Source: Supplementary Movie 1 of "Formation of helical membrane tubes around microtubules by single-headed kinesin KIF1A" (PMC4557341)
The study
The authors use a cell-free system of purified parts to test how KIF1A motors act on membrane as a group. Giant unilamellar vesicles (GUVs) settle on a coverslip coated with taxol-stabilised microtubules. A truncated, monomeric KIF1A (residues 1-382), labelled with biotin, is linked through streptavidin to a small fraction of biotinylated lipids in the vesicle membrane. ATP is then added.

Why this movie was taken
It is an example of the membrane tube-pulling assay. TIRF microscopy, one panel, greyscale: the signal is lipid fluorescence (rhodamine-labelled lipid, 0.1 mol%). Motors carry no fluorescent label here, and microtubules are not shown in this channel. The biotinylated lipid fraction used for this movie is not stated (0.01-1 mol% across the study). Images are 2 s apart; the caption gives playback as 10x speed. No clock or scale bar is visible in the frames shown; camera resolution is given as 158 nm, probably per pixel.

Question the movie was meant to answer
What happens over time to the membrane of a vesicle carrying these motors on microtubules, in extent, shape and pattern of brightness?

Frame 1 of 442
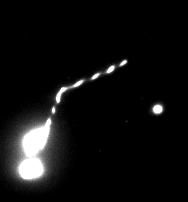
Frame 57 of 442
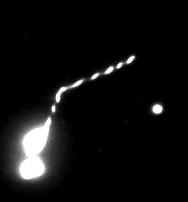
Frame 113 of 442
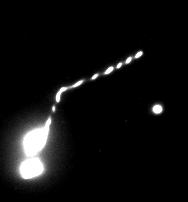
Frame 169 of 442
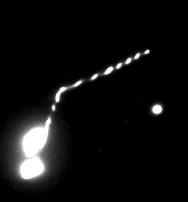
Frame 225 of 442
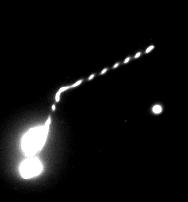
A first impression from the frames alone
KIF1A-pulled tube looks wound around its microtubule, with one handedness kept through the bend and on both tracks. Seen: the bright swellings beyond the bend are elongated and nearly all lean the same way off the tube axis throughout the movie, joined by dim links that run flatter, giving a zigzag. The isolated swelling between vesicle and bend, and the lower limb of the bend, also seem turned in the same sense from their own axis, although that axis points in a different direction. The repeat on the vesicle side of the bend is roughly the same as beyond it. Established: symmetrical pearls should be coaxial with the tube, and TIRF brightens whatever lies nearest the glass. Inference: a narrow tube wraps the microtubule with fixed chirality, each bright stroke being the glass-facing half of a turn. A fixed optical distortion would tilt swellings in one camera direction, not relative to the local axis. Off-axis stepping or sideways diffusion of weakly bound monomers around the lattice could produce the winding. The background does not predict it. Absolute handedness cannot be stated because image parity is unknown.

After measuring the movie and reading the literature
Motor-pulled membrane tube coils around its microtubule track
In this one movie the membrane tube pulled by single-headed KIF1A motors is a coil rather than a row of beads, with one winding sense in all six inner turns measured beyond its bend and probably also before it, which is what the source paper itself reports as its main discovery.

A tube that pearls stays symmetrical, with each swelling lying along the tube. A tube coiled round a filament, seen where brightness falls with distance from the glass, shows one bright slanting stroke per turn, all slanting the same way, joined by dim returns. The first reader described the second pattern.

Limits first: this is one tube in the paper's only movie. Microtubules are not shown, image parity is unknown, and there is no control motor. Core, absolute handedness and cause are therefore untested here.

Beyond the bend, 6 of 6 inner swellings in the later part of the movie lean counter-clockwise of the tube axis by 16 to 21 degrees. Over all frames 99% of 2,343 repeated measurements agree, as do swellings below saturation. The youngest swelling, at the tip, is almost aligned (+3 degrees) and it and its neighbour supply the few negative values. The tube's sideways position and brightness run a quarter period apart.

Simulations show what these tests can tell. Coaxial pearls do not lean; a helix leans by the right amount and its mirror image leans the other way. The lean test did not handle in-plane waves properly, but the phase test separates them: no in-plane version gave strong quarter-period correlation with none at zero shift, while the helix and the movie do. The free vesicle is nearly round, so the camera is not distorting shape.

Before the bend, where the tube runs about 42 degrees steeper, the one isolated swelling leans 19 to 22 degrees in the same sense, even with the vesicle's glow subtracted. The next swelling, at the vesicle neck, leans 8 degrees the other way, measured in a window the vesicle enters. So one of two agrees, and one handedness through the bend is likely rather than shown.

The helix interpretation is supported, with a radius near one pixel and a repeat of about 2 micrometres. Sideways motor bias remains inference from this movie.

None of it is new. The source paper's title, abstract, Figs 1d, 1f, 2 and 4c and Supplementary Note 1 report left-handed helical tubes, using this very tube as the example and 57 tubes for measurement. Fig. 3 concerns straight pulling. The sudden evening-out of turns at frame 176 is noted in Fig. 1f. Later work finds single-headed KIF1A carrying gold rods along left-handed helices. The sense surviving the bend is not written out, but follows from a systematic bias. The Author Correction could not be opened.

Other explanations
1) Pearling: predicts no lean; simulated pearls lean 0 to -0.5 deg and give weak phase correlation (max 0.16); movie +16 to +21 deg and 0.91-0.96. 2%. 2) Camera or display distortion: a vertical stretch turning 25 to 43 deg must be about 2x; the free vesicle is 1.10. Under 1%. 3) In-plane wave: not excluded by the tilt test. Phase: uniform or twice-per-period brightness gives max correlation 0.11 or 0.04, and brightness at the crests gives zero-lag 0.89; the movie gives about 0 at zero lag and 0.91-0.96 at a quarter period; the simulated helix gives 0.02 and 0.83. About 1%. 4) Winding set only by a supertwisted 14-protofilament microtubule: the paper takes a 6 um superpitch, against 2 um here. About 5%. 5) Vesicle glow skewing the isolated vesicle-side swelling: the lean stays +19 to +22 deg after halo subtraction, but this is one swelling and its neighbour disagrees. About 12% for that side only.

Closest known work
PMC4557341 (opened, source paper): same movie, same claim and mechanism, many tubes; differs only in not measuring lean on each side of the bend. PMC9767927 (opened at passages): gold nanorods carried by teams of single-headed KIF1A follow left-handed helices round suspended microtubules; same motor and sense, no membrane tube. PMC7876049 (MKLP1 beads, left-handed) and PMC7244531 (Ncd, right-handed): abstracts only, other motors, no membrane. Left as new: only the per-side lean in this one tube, which follows from the paper's systematic left-handed bias.

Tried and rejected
Pearls, distortion, saturation and repeated frames tested and rejected. In-plane wave: the tilt test was uninformative, rejected by phase. An earlier statement of mine that the vesicle-side lean survived background removal was not yet tested; it has now been run and holds. A sudden re-spacing at frame 176 (gaps 16.5-17, 16.5, 10 px to about 15, 13.5, 13.5) is the 'rapid relaxation of the pitch' in Fig. 1f. Side note: Fig. 1f places it near 3 min and ends near 7.4 min, which fits about 1 s per frame for 442 frames rather than the stated 2 s; the reason is unknown and does not touch this finding.

